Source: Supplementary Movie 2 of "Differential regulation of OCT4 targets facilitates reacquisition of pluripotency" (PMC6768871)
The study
The authors take mouse secondary induced pluripotent stem cells carrying doxycycline-inducible Oct4, Sox2, Klf4 and c-Myc (OSKM), let them differentiate for set times by withdrawing 2i/LIF, then reseed them as single cells in serum/LIF with or without doxycycline and follow whether they return to pluripotency.

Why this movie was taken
It is the 0 h differentiation condition (cells not differentiated before reseeding), in serum/LIF without doxycycline, so OSKM is not induced. Red is constitutive nuclear RFP, marking all tracked cells; green is the Nanog::GFP reporter (GFP replacing one Nanog allele); overlap looks yellow. The last image, labelled "96 hrs staining", is after NANOG antibody staining, also shown in green. Cells were seeded sparsely on mouse embryonic fibroblast feeders. The view is a 5 × 5 mosaic of connected fields taken at ×20; thin grid lines are tile borders. Stated times are 0, 12, 24, 36, 48, 72 and 96 h; some frames may repeat. No scale bar is seen in the frames supplied.

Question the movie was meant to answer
How do single reseeded cells and their descendants grow over 96 h, and what happens to their Nanog signal?

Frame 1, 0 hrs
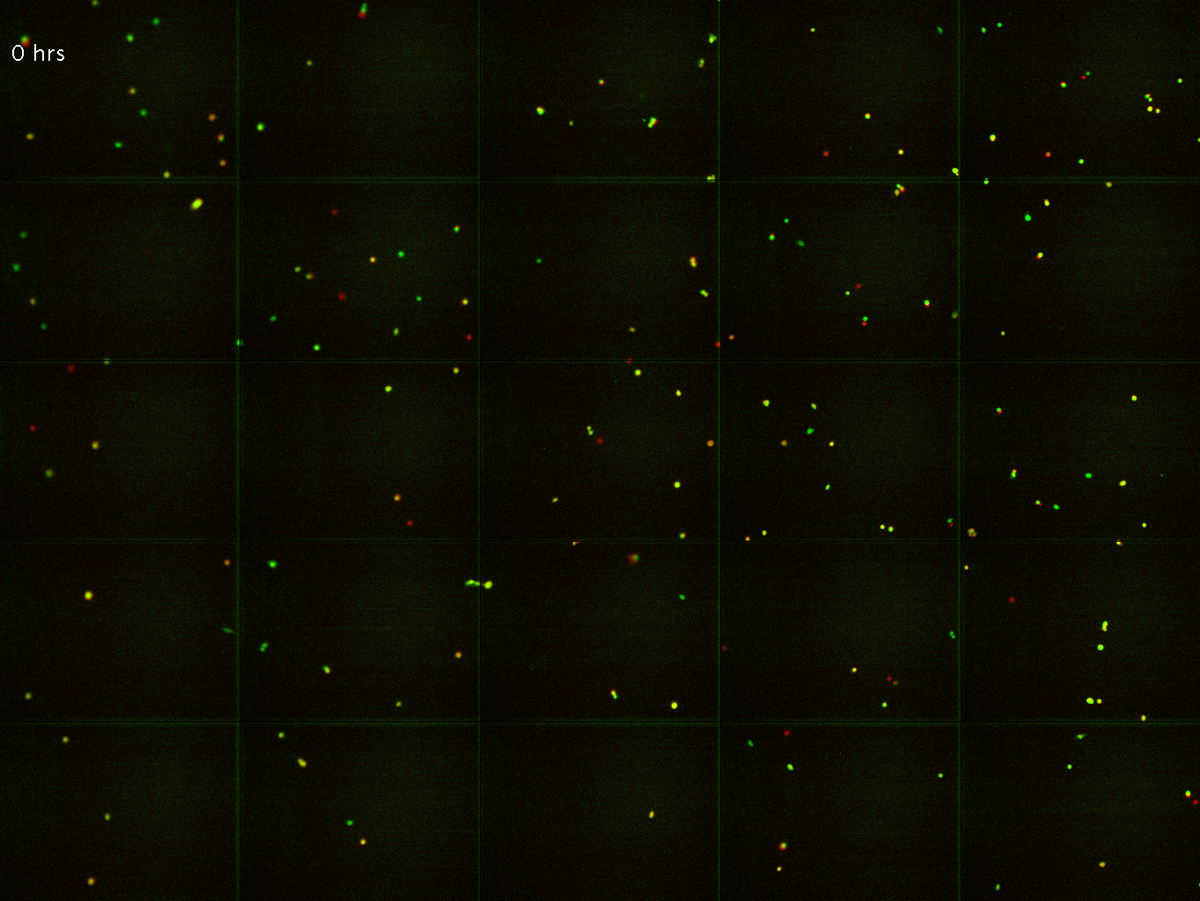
These mouse iPSCs must sustain pluripotency with their own gene network, because without doxycycline the OSKM transgenes are not induced. In mouse pluripotent cells generally, endogenous Oct4, Sox2 and Nanog reinforce one another; LIF supports them through STAT3, while FGF/ERK signalling, no longer blocked once 2i is removed, pushes against Nanog and makes its expression uneven. The feeders, unlabelled here, supply a surface and supportive factors. Nuclear RFP marks the cells whatever their state, while Nanog::GFP reports activity of one Nanog allele, with a lag because GFP can outlast transcription. As the undifferentiated baseline, this condition asks how many single cells survive and found colonies, and whether their descendants keep Nanog on.

At the start the cells are scattered, mostly alone with a few close pairs, so each must attach and divide without iPSC neighbours. Most carry both RFP and Nanog::GFP, as expected of cells that have not left pluripotency. A minority show RFP with little GFP, probably Nanog-low cells. Others show GFP with little detectable RFP, perhaps from weak or silenced RFP, or autofluorescent dying cells. Where the two signals sit side by side, they could be touching cells or one cell that moved between exposures. Viability and colony-forming ability cannot yet be judged.

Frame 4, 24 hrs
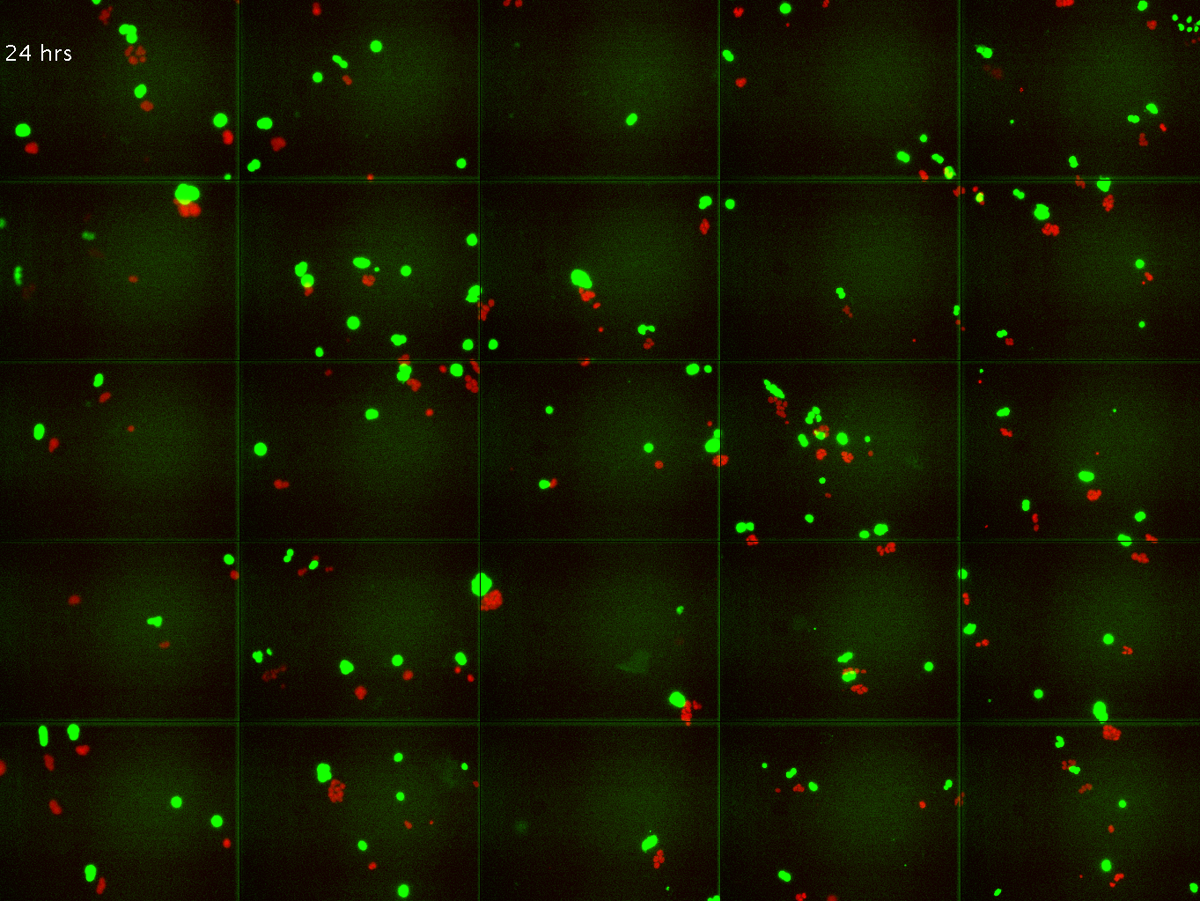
Many of the reseeded iPSCs have survived plating and started dividing without induced OSKM, so their own pluripotency network is evidently supporting growth. Single-cell foci have given way to compact clusters, and the RFP resolves several closely packed nuclei in many of them. That fits one to three divisions at the roughly 12-hour cycle typical of mouse pluripotent cells, with daughters probably held together by E-cadherin. Division is partly offset by loss. Resolvable RFP nuclei rise only about 1.4-fold from 0 to 24 h, and of the RFP bodies present at 18 h, 15 of 39 small ones but only 7 of 65 larger ones lack a successor nearby at 24 h. The lost cells were probably poorly attached or dying, while multicellular clusters held on.

Nanog cannot be read at 24 h. The bright bodies in the reporter channel sit exactly where RFP cells were at 18 h, including every cell that then had RFP with little GFP, and are missing from nearly all the places where cells had GFP without RFP. They are therefore probably an overexposed 18 h RFP image shown in the wrong channel, not Nanog::GFP. The 18 h image is the better guide: about 106 of 146 bodies carry both RFP and Nanog::GFP, so Nanog persists in most early clusters, while about 15 have RFP with little GFP.

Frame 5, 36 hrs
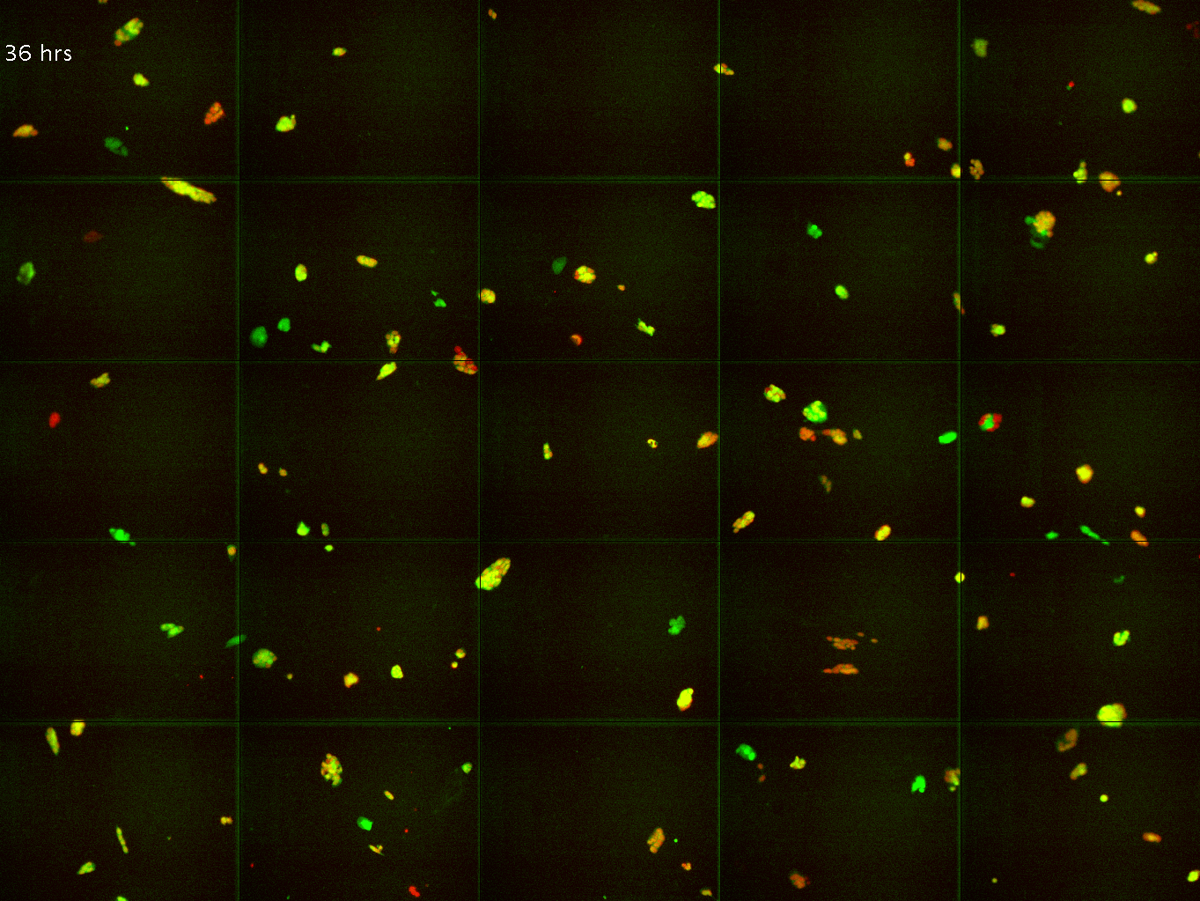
The surviving iPSCs are becoming established colonies that still largely express Nanog, without help from induced OSKM. The larger clusters are the ones that last. Since 24 h, 8 of 78 larger RFP clusters but 9 of 23 small RFP bodies have no nearby successor, consistent with loss of poorly attached cells, although movement between frames could also explain some. Resolvable RFP nuclei rise about 1.4-fold and RFP area about 1.5-fold in 12 h. That is less than one full doubling, as expected if division is offset by loss and nuclei overlap. Many clusters are elongated, perhaps along the fibroblasts beneath, but on average they are no more elongated than at 24 h, so growth has not visibly reshaped them.

Nanog can be read here: roughly two-thirds of foci carry both RFP and Nanog::GFP. Some colonies are RFP-dominant, and a few mix GFP-rich and GFP-poor cells, as expected if sister cells in serum/LIF fluctuate in Nanog or begin to exit pluripotency. In one, GFP-positive cells without RFP are ringed by RFP-positive, GFP-poor cells, which could be separate founders or RFP silencing. Other GFP-dominant clusters may also have weak or silenced RFP; dim, smooth ones could be feeders.

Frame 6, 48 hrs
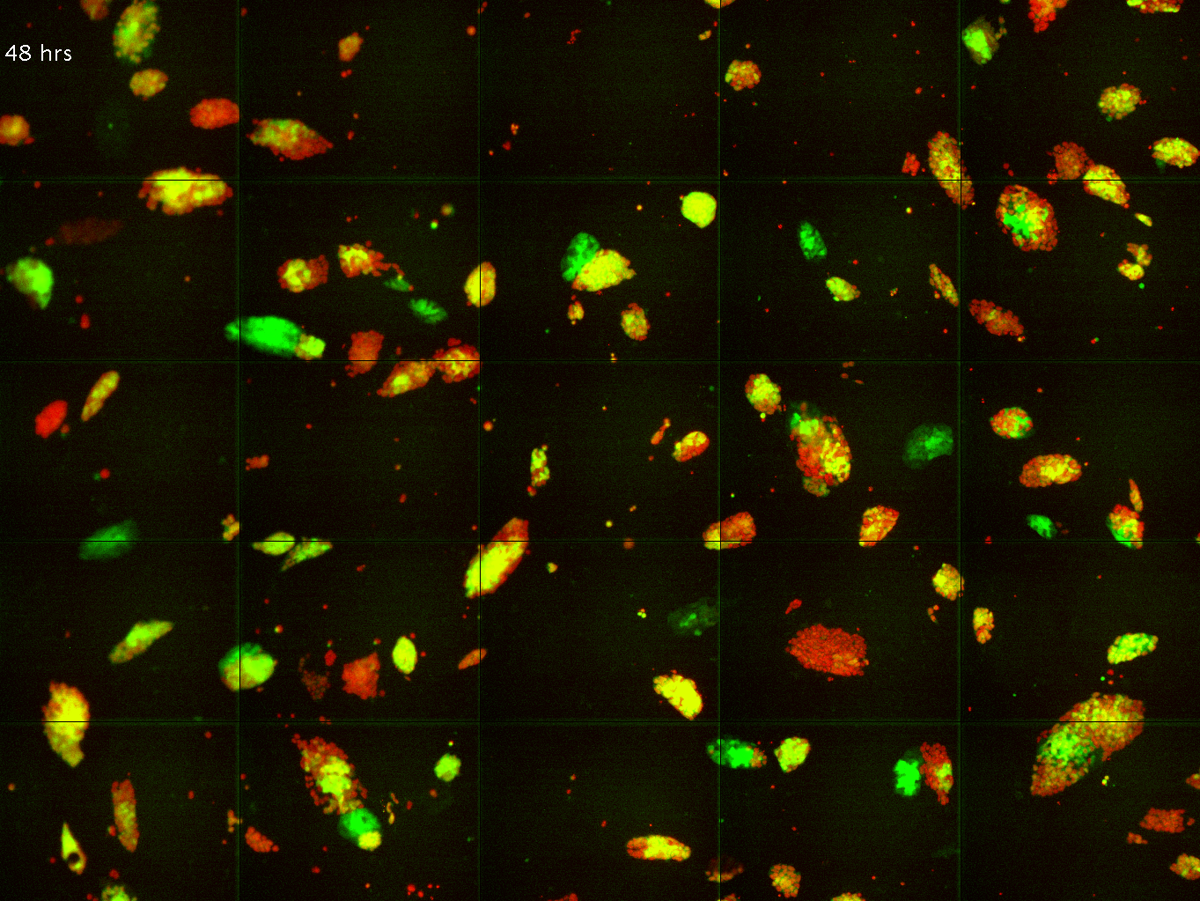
The surviving iPSCs are now in rapid colony growth, and Nanog expression is becoming patchy within and between colonies. Small clusters have become dense, many-nucleus colonies. RFP area rises about 5.6-fold and resolvable RFP nuclei about 4.7-fold, more than two doublings in a labelled 12 h. Spreading and merging cannot multiply nuclei, and modelled cycles in serum/LIF average about 8.5 h for Nanog-high and 13.5 h for Nanog-low cells [PMC5543144], so the true interval was probably longer than labelled. Neighbouring clusters do appear to have joined, including the two RFP-dominant groups that now form one broad colony, so some mosaics probably have several founders.

Many colonies hold Nanog::GFP in a patch or core, with RFP-dominant cells at the margin. In about 50 of 67 RFP colonies GFP relative to RFP is clearly higher in the centre, so thickness alone is a less complete explanation, though clipped RFP there could exaggerate the difference. Edge cells may be starting to exit pluripotency as serum and FGF/ERK signalling act without 2i. The merged RFP-dominant colony grew well, so low Nanog::GFP has not stopped division here.

Several GFP-dominant clusters also expanded, making iPSCs with weak or silenced RFP likelier than the feeders or dying cells suggested earlier. Scattered RFP specks are probably shed or dying cells.

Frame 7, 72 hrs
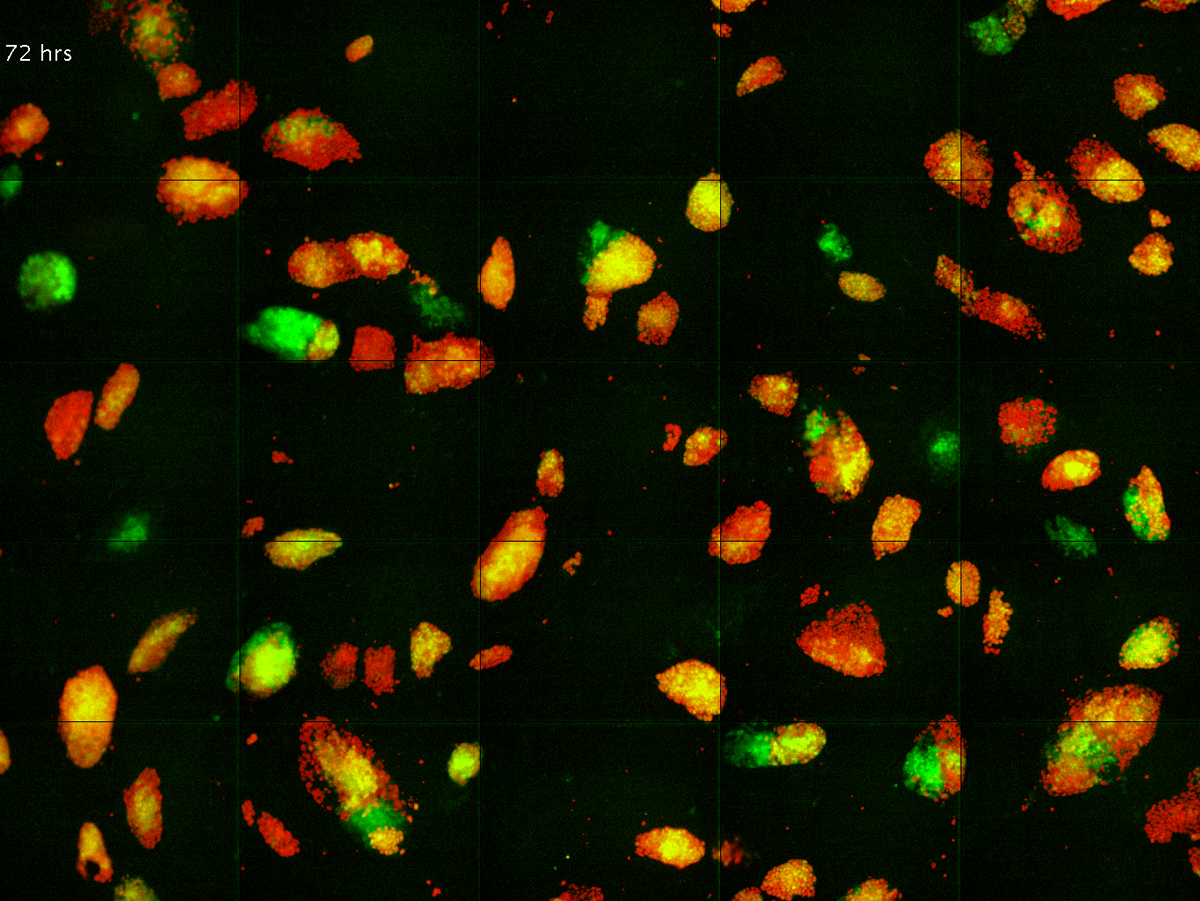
The iPSC colonies have grown further without induced OSKM, with Nanog unevenly maintained, but this image probably does not show 72 h. It is identical, apart from its label, to the live image labelled 96 h, so the state at 72 h is unknown and any rate based on it is unsafe. Compared with the 48 h image, covered area is up about 1.5-fold and resolvable RFP nuclei about 1.8-fold. The nuclear count is a minimum, because cells are probably piling into domes; slower cycling or death could also limit growth. Several neighbours have touched or fused, and Nanog-rich and Nanog-poor sectors stay distinct, as expected of cohesive descendants that mix little.

Nanog::GFP has dropped relative to RFP in many colonies. Displayed RFP has roughly doubled in many of the same colonies, so exposure probably explains part of this, but not one mixed colony becoming almost wholly RFP-dominant with loosely spaced nuclei while neighbours keep bright Nanog cores. Its cells have lost reporter signal and may be leaving naive pluripotency, though the reporter follows only one Nanog allele. The large RFP-dominant colony retains a GFP-positive side, so it is not uniformly Nanog-low.

Several GFP-dominant clusters faded or lost visible extent, while others persist or grew. If RFP is silenced there, cells losing Nanog would become invisible, so death cannot be assumed.

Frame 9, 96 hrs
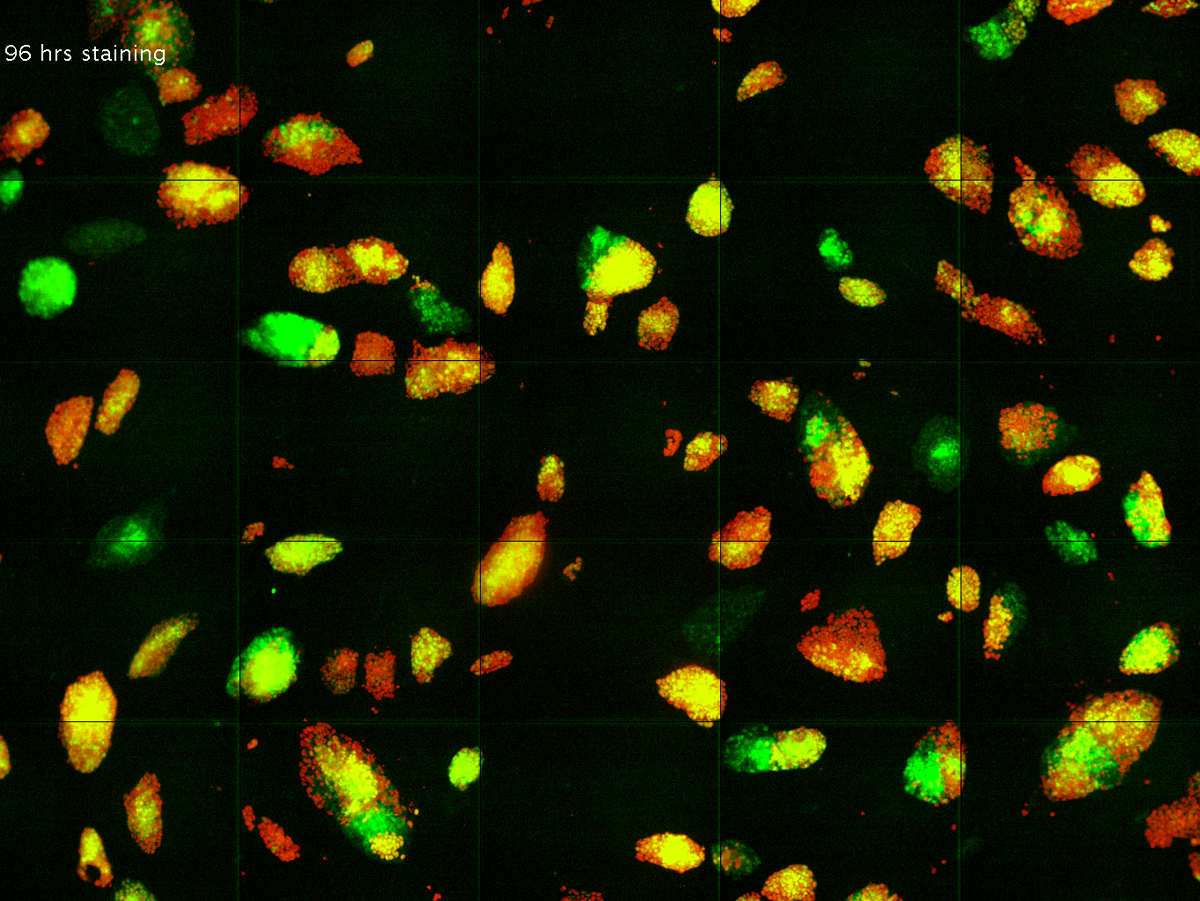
Most iPSC colonies contain NANOG protein at 96 h without induced OSKM, but its level varies between cells and some colonies remain low. The colonies and nuclei are the same ones, in the same places, as in the preceding live image, so staining, not another day of growth, separates the two. Antibody signal adds to GFP, so the general brightening is not evidence of renewed Nanog expression. While RFP stays within about 5%, the reporter channel gains about 1.5-fold in a typical colony, and more in several RFP-dominant ones. In the loosely spaced colony it roughly doubles, with NANOG signal over many nuclei, while other colonies stay RFP-dominant. Because GFP replaces one Nanog allele, the intact allele probably supplies protein the reporter missed. Most Nanog-positive mouse ES cells in serum/LIF were reported to express one allele at a time [PMC3708867]. Clipping in bright colonies could also make weak ones seem to gain more.

Some RFP-negative clusters resolve into nucleus-sized spots, supporting NANOG-positive iPSCs with silenced RFP. Faint patches reappear where dim GFP or weak RFP marked colonies at 48 h. They are probably surviving descendants with nearly silent reporters and low NANOG, although nonspecific staining is not excluded.

Many loose RFP specks are gone, probably washed away during staining.

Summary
Without induced OSKM, these mouse iPSCs must sustain pluripotency through their endogenous network. In mouse pluripotent cells generally, LIF supports that network, while FGF/ERK signalling, no longer blocked without 2i, makes Nanog uneven. At 0 h the cells were mostly single, and most carried both RFP and Nanog::GFP, as at 18 h. By 24 h many had formed small multinucleate clusters while many small bodies were lost. Nanog cannot be read at 24 h, because the reporter channel there matches the 18 h RFP cells. At 36 h larger clusters persisted and about two-thirds of foci carried both signals. By the 48 h image they were dense colonies, enlarged by division and some merging, and Nanog::GFP was patchy; nuclei had risen about 4.7-fold, too much for 12 h, so that interval was probably longer. The image labelled 72 h is identical to the live 96 h image and probably shows 96 h. Its colonies covered about 1.5 times the 48 h area, more had fused, and GFP had fallen relative to RFP in many, although exposure contributes. Staining of the same cells at 96 h showed NANOG signal in most colonies, low in some. Antibody adds to GFP there, so brightness cannot show that Nanog rose.

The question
The movie answers partly. Many reseeded cells or their close groups founded colonies without doxycycline: scattered cells at 0 h, multinucleate clusters at 24 h and large colonies from the 48 h image on. Growth was uneven, with early loss mainly of small bodies. Growth between 72 and 96 h cannot be judged, because no distinct 72 h image is shown. Nanog signal persisted in most colonies but became heterogeneous within and between them, already in a few at 36 h and widely from 48 h, with NANOG protein still widespread at 96 h. A colony-forming fraction and individual fates cannot be read, because intervals are long, colonies merge, some cells lack detectable RFP, exposure varies and some images are mistimed or misassigned. Nor can this movie alone show that differentiated cells behave differently; that needs the other conditions.

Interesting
First, GFP-positive, RFP-negative cells adjoin RFP-positive cells in several colonies at 36–96 h. They could reflect merged founders or RFP silencing; expansion and nucleus-sized spots make iPSCs likely in some, but the cause is uncertain. Lineage barcoding, frequent imaging and PCR for the RFP transgene would separate these.

Second, several RFP-dominant colonies with weak live GFP showed added NANOG signal after staining, in the same nuclei. Protein from the untagged allele, missed by the reporter, could explain this, with moderate confidence given shared-channel staining; most Nanog-positive ES cells in serum/LIF were reported to express one allele at a time [PMC3708867]. Staining in a separate far-red channel, with a secondary-only control, or an allele-specific RNA assay would test it.

Third, Nanog::GFP relative to RFP is often highest in colony cores, in about 50 of 67 RFP colonies at 48 h. Edge cells may exit pluripotency first, but clipped RFP and central thickness could exaggerate this; confidence is low to moderate. Confocal NANOG-to-RFP ratios, with and without MEK inhibition, would distinguish these.

